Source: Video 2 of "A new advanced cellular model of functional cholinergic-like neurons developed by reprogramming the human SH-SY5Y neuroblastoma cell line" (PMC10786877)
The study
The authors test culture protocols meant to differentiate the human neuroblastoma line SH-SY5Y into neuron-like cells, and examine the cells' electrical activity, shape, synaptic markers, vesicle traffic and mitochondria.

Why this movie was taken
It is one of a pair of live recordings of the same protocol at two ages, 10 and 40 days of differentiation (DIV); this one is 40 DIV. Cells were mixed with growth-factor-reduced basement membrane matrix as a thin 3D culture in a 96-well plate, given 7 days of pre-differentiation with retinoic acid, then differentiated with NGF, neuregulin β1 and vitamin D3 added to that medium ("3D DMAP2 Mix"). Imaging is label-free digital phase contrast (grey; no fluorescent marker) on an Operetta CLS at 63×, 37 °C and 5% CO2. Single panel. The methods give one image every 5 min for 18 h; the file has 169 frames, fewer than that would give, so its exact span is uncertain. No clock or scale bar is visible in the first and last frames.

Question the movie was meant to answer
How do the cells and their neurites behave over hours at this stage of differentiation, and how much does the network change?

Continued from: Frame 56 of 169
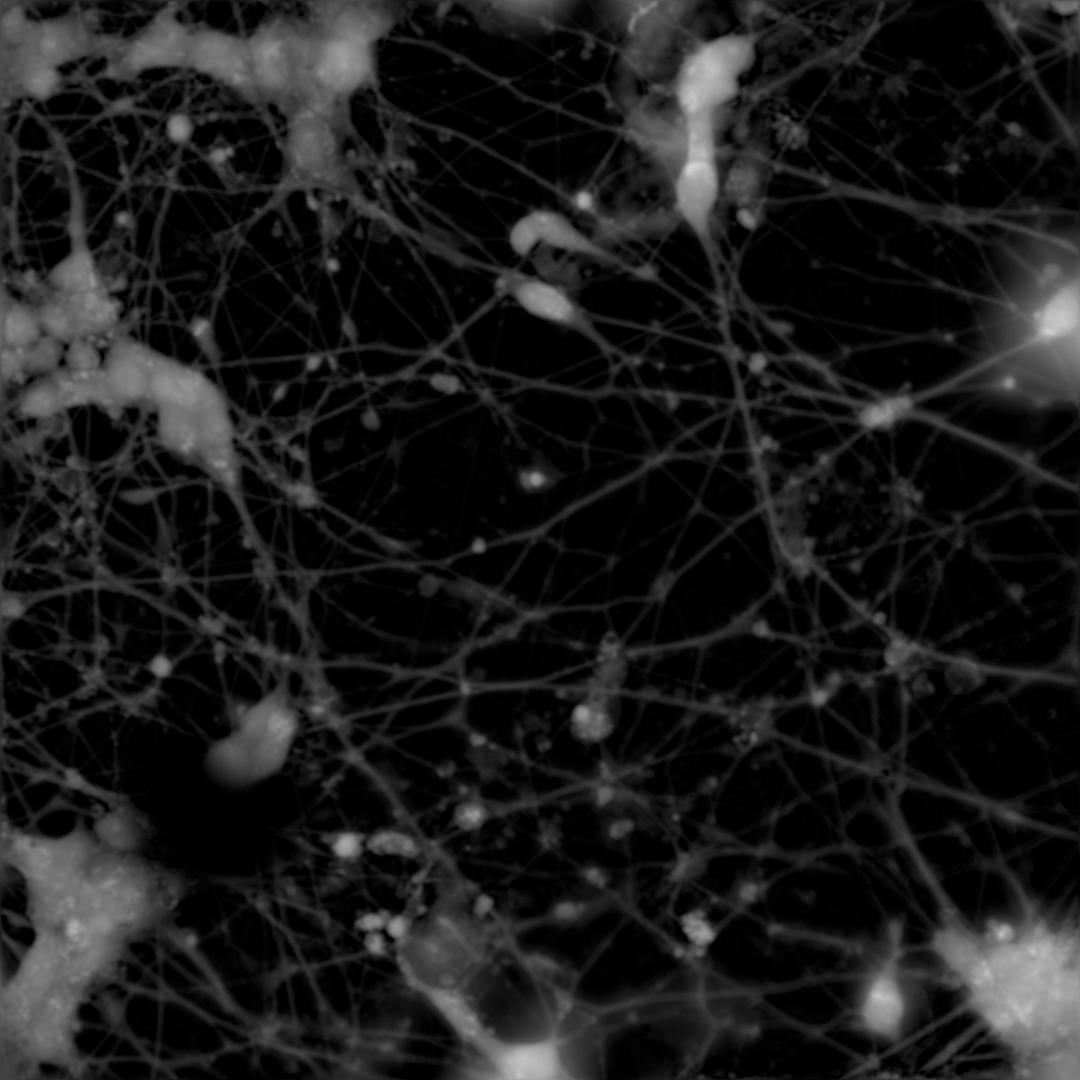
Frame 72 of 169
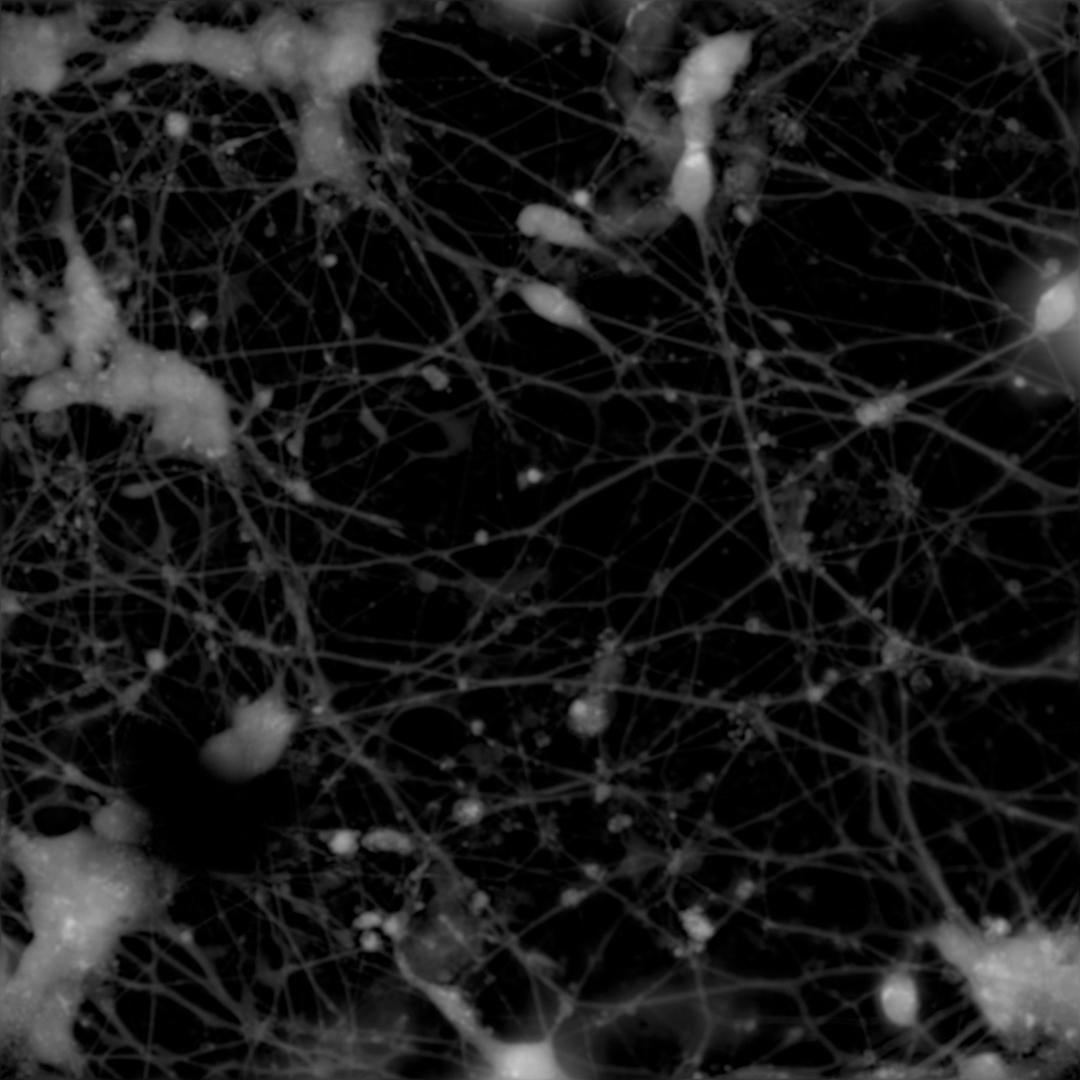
The cells keep shifting their bodies, now mainly by changing shape, while the network's main routes hold for about 80 minutes (at the stated interval). The soma at the lower border reduces its remaining leading process to a faint thread about midway, rounds up to a short oval and edges toward the neighbouring clump. Loss of front adhesion plus cortical contraction would explain both changes; early mitotic rounding or detachment is also possible, but no division is visible.

Near the centre, the curved cell gradually straightens into an oval, while its former partner slides a little further along its own process and tapers at both ends. Each soma thus seems to align with its neurite, probably through cytoskeletal tension.

The left clump draws in and blunts its taper toward the long cable, while its opposite side stretches into a narrower point, so its cells redistribute rather than simply compact. The upper clump broadens downward, qualifying the earlier reading of steady compaction.

The spindle cell on the right has nearly stopped. The bead it passed creeps a fraction of a soma length toward the edge on its own thin neurite, so it is not a fixed anchor.

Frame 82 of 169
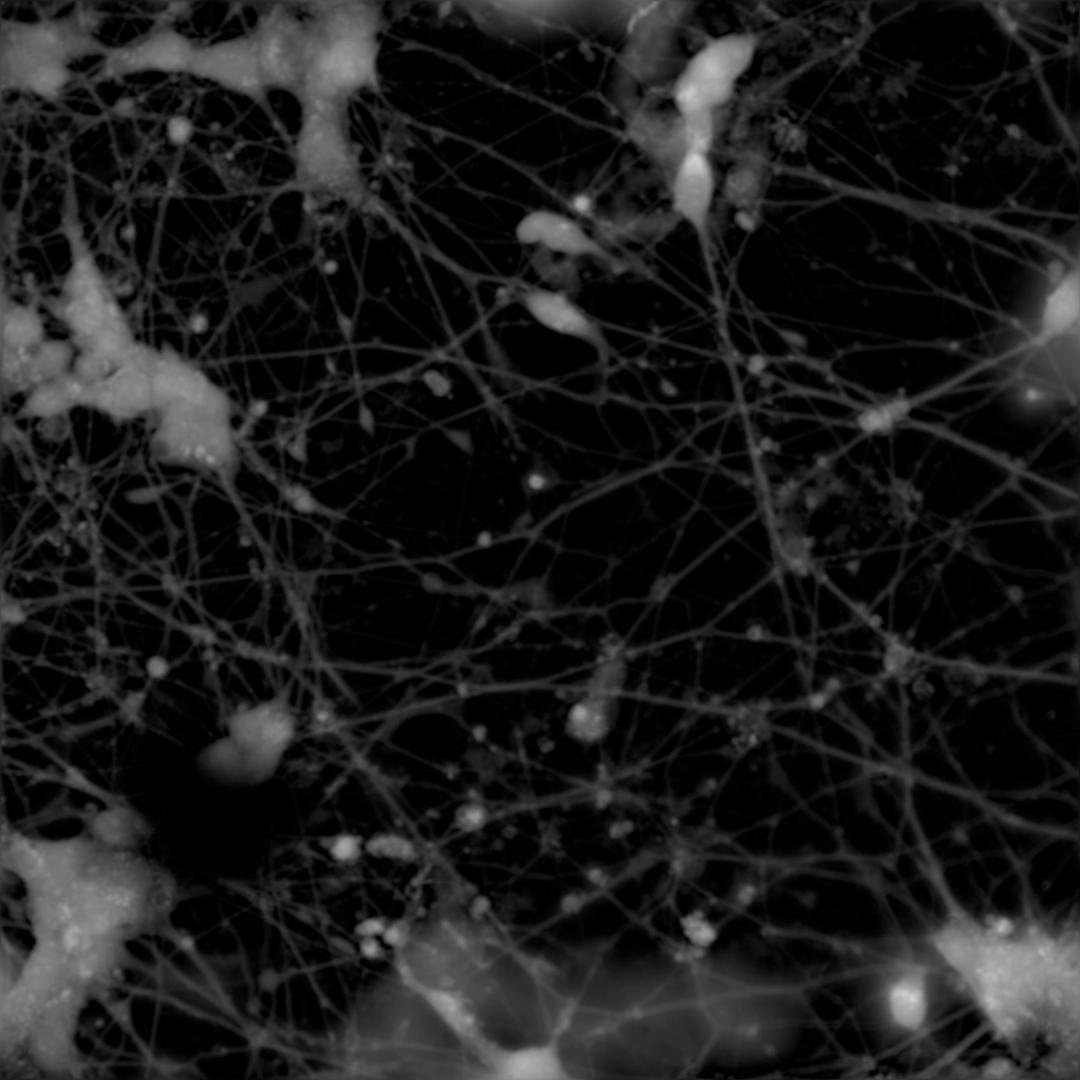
The network keeps its routes for about 50 minutes (at the stated interval), while tension and adhesion adjust along them. Near the right-hand edge, a bundle that curved where another strand ran along it splits: the strand peels away to form a new three-way junction just below, and the bundle pulls straight. This looks like unzippering, the reverse of the merging seen beside the lower-right clump, so bundles here can open as well as close.

The spindle cell resumes its slide past the same edge, beyond the shared drift, so its earlier near-stop was a pause. Near the centre, the curved cell bends again, so its straightening was reversible rather than lasting alignment with its neurite. Its former partner creeps along its process, whose far end swings to a steeper course.

The lone cell mass above the lower-left clump develops a cleft between two lobes, more likely neighbours rearranging than division. The soma at the lower border stays compact and intact and edges toward its clump. Continued compactness without division weakens the mitotic explanation, favouring contraction or reduced adhesion. Haze nearby is probably out-of-focus signal, not new growth.

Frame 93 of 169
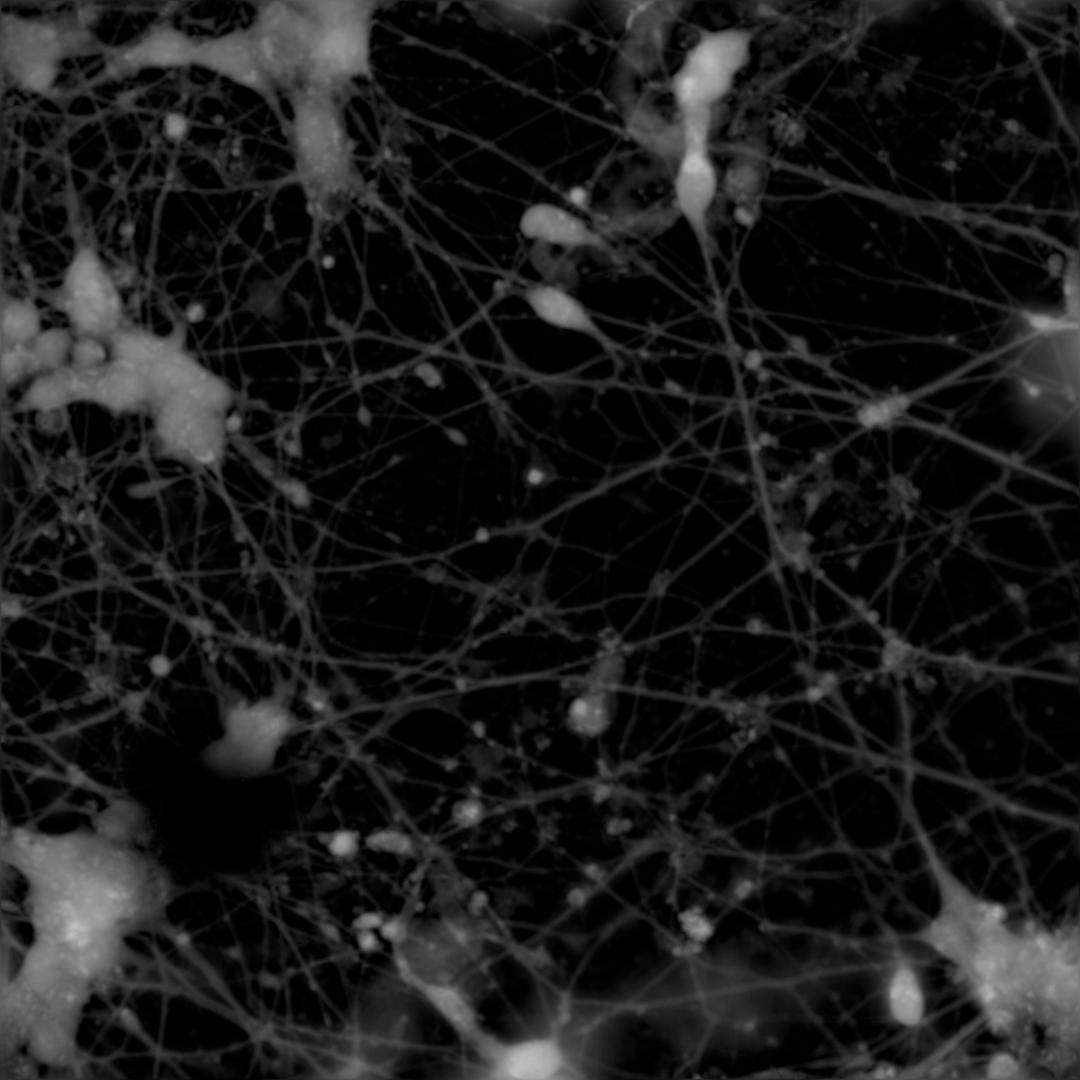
The network tightens further at the lower-right clump. Over about 55 minutes (at the stated interval), the closely parallel strands leaving its tip merge progressively into one thick cable, and the clump margin draws out into a cone along it. This supports the earlier zippering idea: merged neurites probably focus tension on a single point, pulling somata or their cell cortex into the cable base. Active extension of the clump is also possible.

The soma beside it re-elongates toward a pointed tip without dividing, so its rounding was probably a reversible contractile or adhesion state, not mitosis.

In the left clump, the uppermost cell shortens its taper and separates into a distinct teardrop as rounded neighbours emerge, favouring local loosening over compaction. The lone mass above the lower-left clump loses its cleft and becomes angular, so that split was transient.

The spindle cell crosses most of the right-hand edge but does not leave entirely: a strip of it stays in view against a small rounded body. A thick, tapered foot then appears at the base of this strip, along the bundle, and is probably that cell's own process. Most long routes persist.

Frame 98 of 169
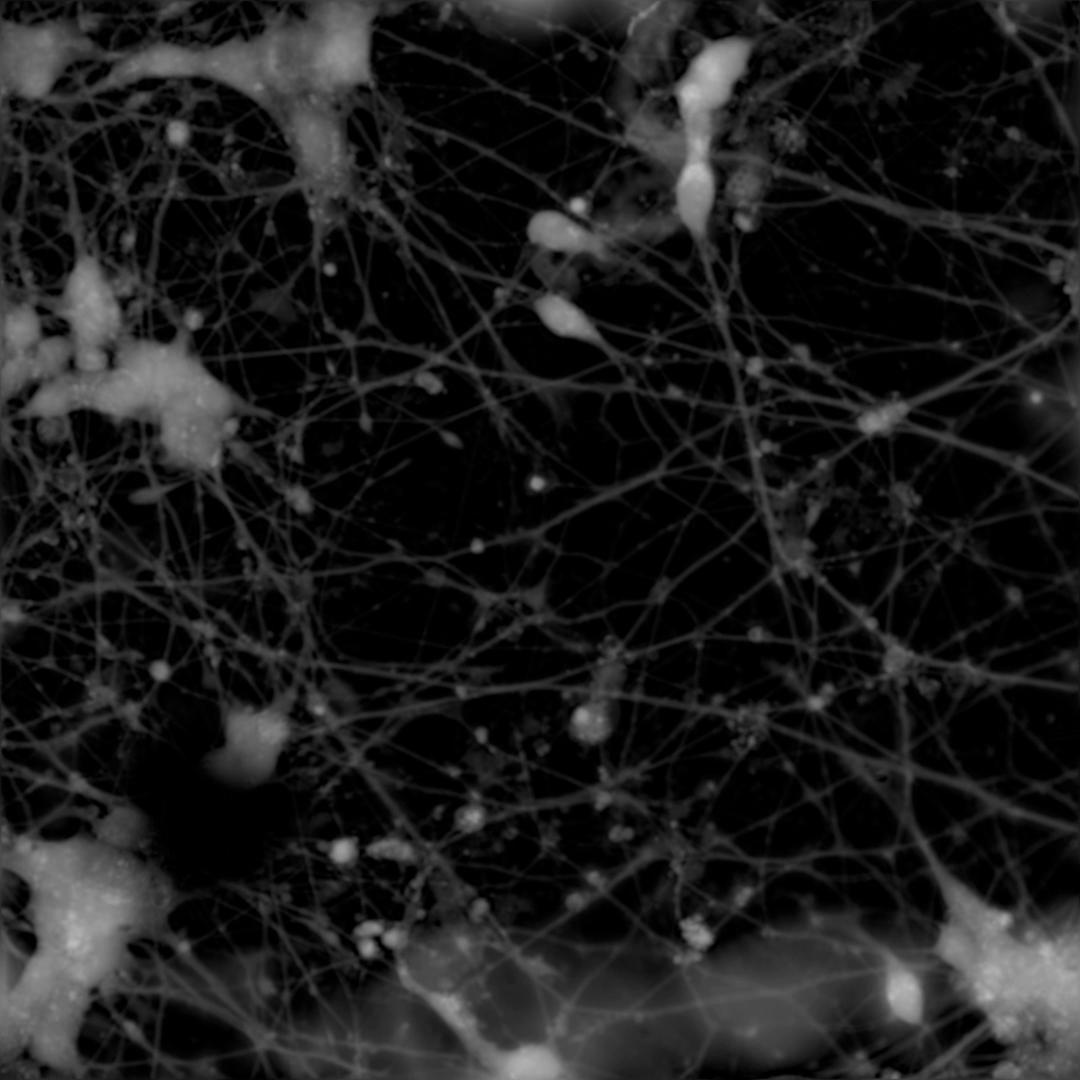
The network keeps its long routes over about 25 minutes (at the stated interval), while single cell parts still withdraw, extend and reshape. The tapered, thickened process at the right-hand edge holds for about 10 minutes, then is gone one interval later, leaving the bundle it lay on in place. The strip of cell above it stays at the edge but thins and dims, so the process probably recoiled into a cell now lying almost wholly out of view. Fast withdrawal fits sudden release of an adhesion with actomyosin recoil.

The soma beside the lower-right clump does the opposite: from its pointed tip it shows a longer process, which swings away from the clump to curve into the open mesh. Its earlier loss of a process was therefore not final.

In the left clump, the margin facing the open mesh draws out into a fine point continuous with a neurite, and the rounded cell beneath the teardrop becomes less distinct. The clump is thus probably being pulled by its neurites while its somata resettle, so its loosening was not steady.

The formerly touching pair near the centre barely moves beyond the shared drift. The spreading haze along the lower border fluctuates and is probably out-of-focus signal.

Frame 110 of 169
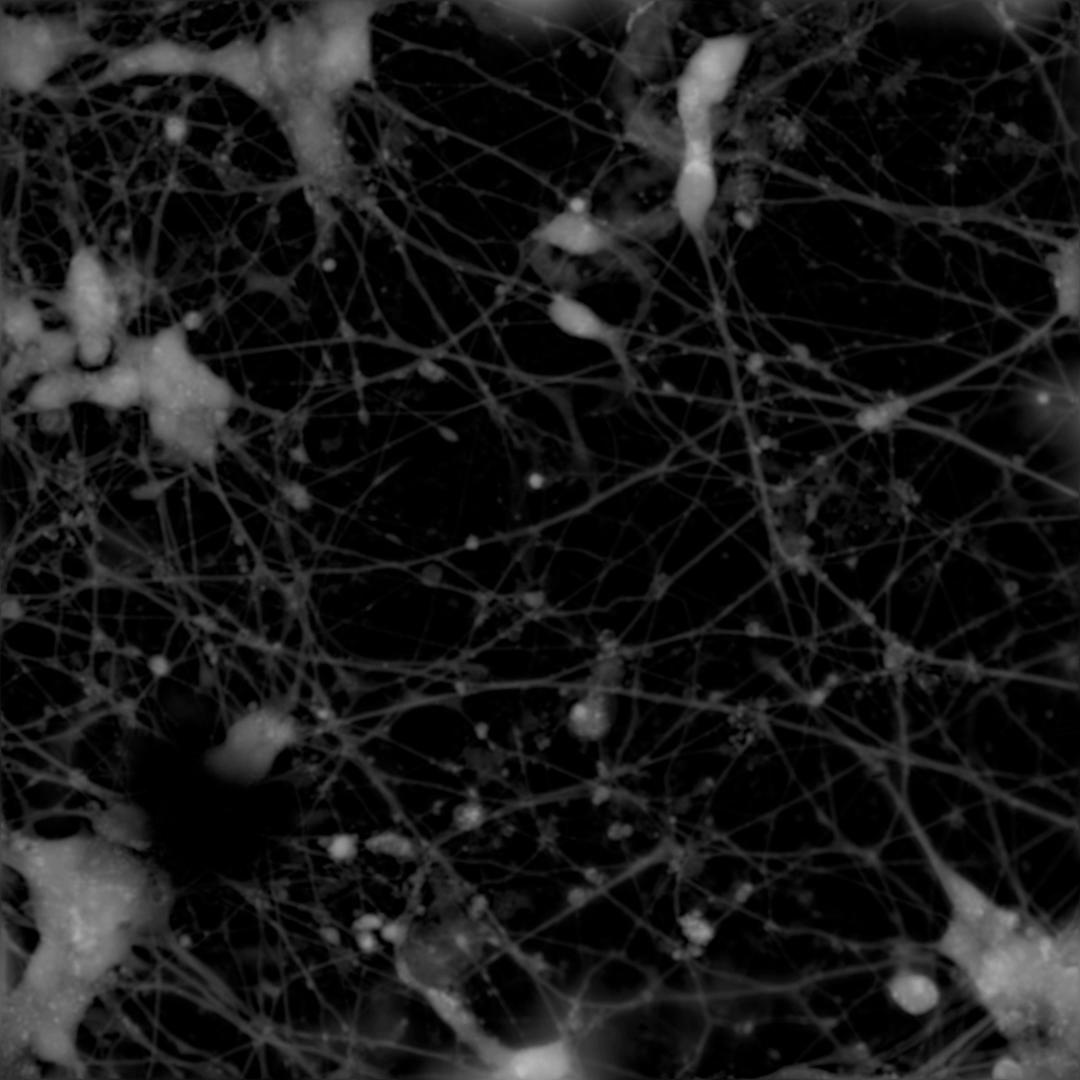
The cells still resettle along lasting routes over about an hour (at the stated interval). The soma beside the lower-right clump keeps its spindle shape and long curved process for roughly the first half, then loses them abruptly: within about 5 minutes it contracts into a small two-lobed body, and over the next 20 minutes it fuses its lobes and rounds up. Collapse of adhesion with strong cortical contraction fits this. The lobes rejoin, so it is not a division; an early step of cell death is possible.

Near the centre, the curved cell becomes angular, as if pulled from several contacts, while its former partner slides along its process, whose base thickens. In the upper tandem pair, the thin neck fills as the upper soma elongates toward its neighbour, probably through cytoplasm or soma movement along their shared process.

The left clump keeps its tapered point toward the mesh but raises a second peak beside it and narrows between its lobes, as if drawn by more than one neurite. At the right-hand edge, the strip of cell that remained broadens again above the bundle junction, most likely the spindle cell coming back. The lower haze largely clears while the neurites there remain, supporting out-of-focus signal.

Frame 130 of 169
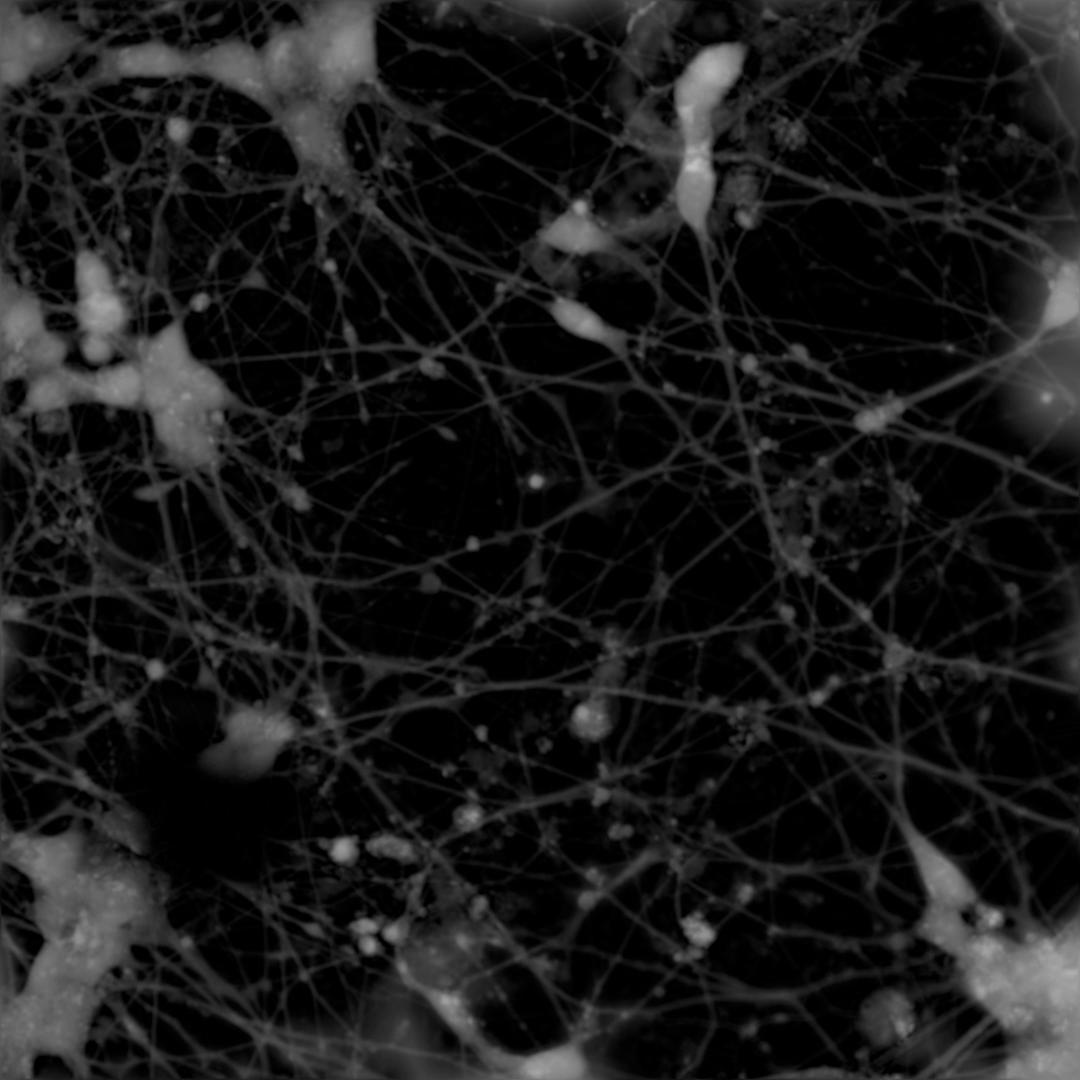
The rounded soma beside the lower-right clump fails early in this interval of about 100 minutes (at the stated rate). Within about 25 minutes it swells from a small bright sphere into a broader, dimmer disc, soon turns granular, and does not recover. Its contrast roughly halves by the end, consistent with lost dry mass. In phase imaging of other cells, contraction and blebbing followed by membrane rupture marks apoptosis with secondary necrosis, while swelling and rupture mark lytic death (PMC6994697). This cell probably dies by one of these routes; flattening or leaving focus remains possible.

The lower-right clump keeps yielding to tension. Its cone lengthens into a wedge along the thick cable, while a gap opens at its base beside a small rounded body, and the cable swings from an oblique course to line up with the upright neurite above. Probably its adhesion shifted between crossing strands, redirecting the pull. The wedge looks increasingly like a single soma drawn or migrating out of the clump, though it remains attached.

Near the centre, the curved cell's former partner tapers at both ends along its process. At the right-hand edge, the returning cell mass thickens and sharpens onto the bundle it had left by. Most long routes persist.

